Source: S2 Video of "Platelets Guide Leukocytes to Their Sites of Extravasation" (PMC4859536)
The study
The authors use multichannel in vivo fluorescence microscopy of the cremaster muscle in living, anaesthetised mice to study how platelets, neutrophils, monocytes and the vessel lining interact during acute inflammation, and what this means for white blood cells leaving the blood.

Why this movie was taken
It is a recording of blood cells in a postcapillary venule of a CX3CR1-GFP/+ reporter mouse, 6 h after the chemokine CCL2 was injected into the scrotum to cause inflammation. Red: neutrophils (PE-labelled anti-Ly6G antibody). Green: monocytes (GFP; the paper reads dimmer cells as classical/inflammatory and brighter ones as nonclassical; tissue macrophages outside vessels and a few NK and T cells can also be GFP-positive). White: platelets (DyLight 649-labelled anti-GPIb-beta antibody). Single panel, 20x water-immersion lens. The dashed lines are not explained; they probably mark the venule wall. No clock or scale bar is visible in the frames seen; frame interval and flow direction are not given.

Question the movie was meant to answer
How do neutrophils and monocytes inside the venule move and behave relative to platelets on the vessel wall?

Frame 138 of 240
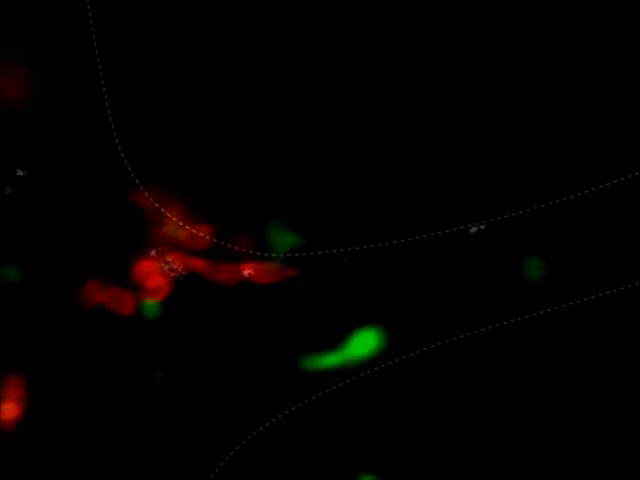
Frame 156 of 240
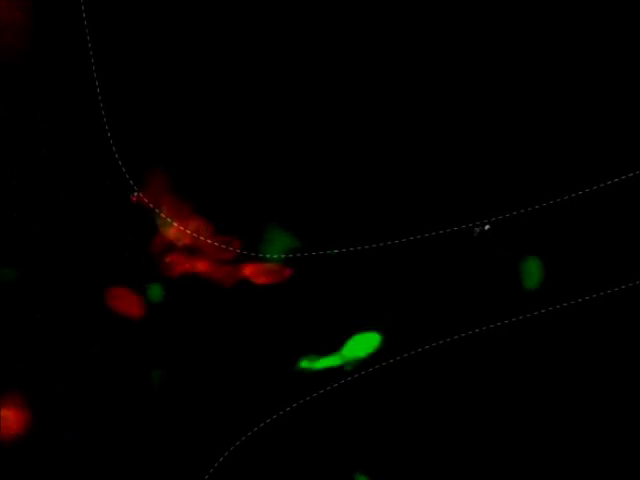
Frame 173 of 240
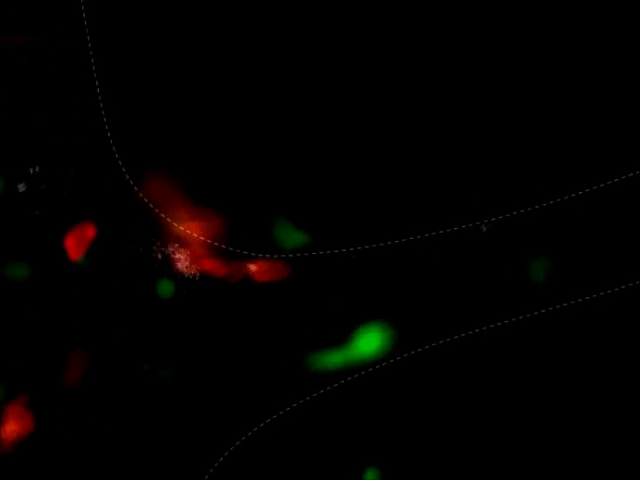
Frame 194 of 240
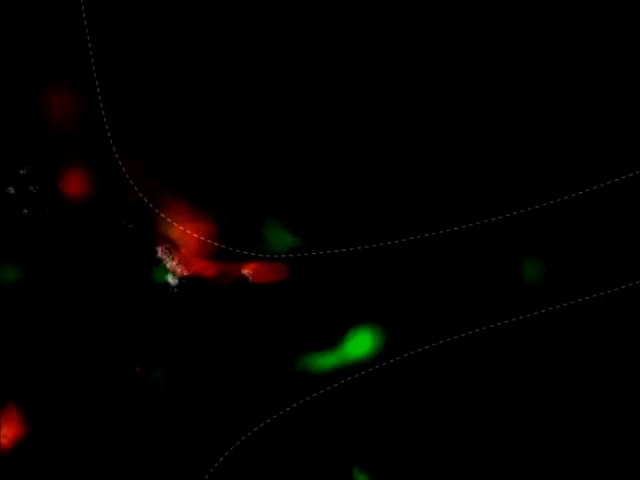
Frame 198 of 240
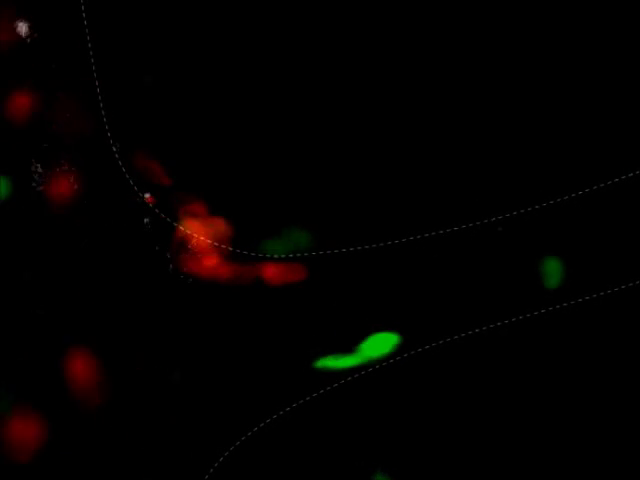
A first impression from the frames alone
An arrested GFP-positive cell resumes movement toward the platelet network, touches it and is then gone. Frames: a round, moderately GFP-positive cell appears around 138 and shifts mainly with the tissue through 149-183 while neighbouring neutrophils turn over. It then moves nearly its own diameter to the platelets by 189-194 and is absent at 198 as focus sharpens. It had been visible in both focal planes earlier, so detachment is more likely than simple defocus. Inference: a possible classical monocyte may have searched out or been pulled onto platelets and left with or without them; downward migration out of plane or creeping under shear is also possible. A hold, a short directed move and then loss differs from simple rolling.

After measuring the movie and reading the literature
Paused green blood cell reaches platelets, then disappears
In an inflamed mouse vein, one green white blood cell (probably a monocyte) paused near a clump of platelets, shifted almost one cell width onto it, and was gone by the next image.

The tests that would show a search for platelets (flow direction, depth, platelet depletion, many tracks) cannot be run on these files; the flow test was tried and failed. What follows is one cell in one movie.

A round, moderately green cell appears at frame 138 on the lumen side of a venule junction, beside several neutrophils. Each image is repeated about four to five times, so the cell is in 14 real images. Measured against two other green cells, it first moves 16 px toward the cluster, then holds through eight images (147-177), shifting about 2 px. Between 181 and 186 it jumps 11.6 px; by 190 it has moved about 16.5 px, roughly 0.8 of its diameter. Overlap with platelets is seen at 194 only. At 198 it is absent and it is not seen again.

The first reader's description holds. Vertical step noise is about 1 px, and an earlier switch from blurred to sharp moved the cell only about 1.4 px, so drift and focus do not make the step. The cell had been visible in sharp and blurred images and is missing from both afterwards. Some measurements are less kind: platelet visibility varies with focus, white covers part of the cell at 194, and a small rise in green/red ratio at 228 and 237 means weak green under red cells is not fully excluded.

The likeliest account is ordinary: a crawling leukocyte, probably a monocyte, arrests, creeps onto platelets and detaches. Its second move continues the way it came, so creep along flow fits as well as attraction. Three green cells came near this cluster. Two overlapped platelets and both were gone or nearly gone by the next image; only one showed the hold. S1, S3 and S4, judged by eye, showed none.

The source paper already makes the approach its message. The S2 legend says crawling neutrophils and monocytes arrest at adherent platelets, and Fig 7A shows a green cell travelling to a platelet clump over 100 s. It treats contact as leading to extravasation; I found no mention of monocytes that touch and leave. Reviews describe pauses in monocyte crawling and crawling that ends in detachment, for patrolling monocytes. What is left is a possible brief contact by a probable monocyte, seen once with a hold. A useful test would score every monocyte-platelet contact as leaving or transmigrating, with z-stacks and a flow tracer.

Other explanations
1. Passive creep along flow or a push (about 30% as cause of the shift; compatible with detachment). For: it came from the same side at 138-143, so the second move continues its earlier path. Against: no neutrophil touches it at 181-190. Flow direction test failed.
2. Migration downward or through the wall (about 20% as fate). For: the paper says monocytes transmigrate at such sites. Against: loss in one image, and a widefield 20x 0.5 NA lens should leave blur.
3. Hidden by display overlay, defocus or sideways jump (about 10% as fate). For: 198 has a landmark jump of about 20 px; red can hide weak green; ratio rise at 228 and 237. Against: earlier visible in both focal states, absent afterwards in both.
4. Lost in another unseen way, such as passing under the cluster (about 10%).
5. NK or T cell (about 5%, separate question of identity).
6. Pulled by platelets (under 10% as cause): no tether visible.

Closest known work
Nearest: PMC4859536 (source, opened): same approach and arrest at platelets; left over is only the loss right after contact, in 1 cell with a hold. 
PMC8485030 (review, passages opened): crawling often ends in detachment, with MT4-MMP cleavage of integrin proposed; concerns patrolling monocytes and says classical ones more often transmigrate. 
PMC5742122 (review, passages opened): static dwell phases, mixed crawling and rolling, most patrollers in plaque-prone arteries eventually detach, activated platelets needed to increase patrolling; differs in subset. 
PMC4280847 (neutrophils scan for activated platelets): seen only as a citation, not opened; a lead only.

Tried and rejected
Flow direction from displacements of 118 moving blobs: not informative, as cells cannot be matched between images. Tissue drift: rejected by landmark subtraction. Focus switch as cause of the step: a like switch at 151-156 gave only about 1.4 px. Pure defocus as cause of loss: unlikely, absent afterwards in both focal states. Hidden under red: not supported by residual green, though strong red could hide weak green and the ratio rises at 228 and 237. First tracking crop cut the cell at y=285 and was replaced (a check versus). S4 change-point test did not isolate distinct images; S4 judged by eye.

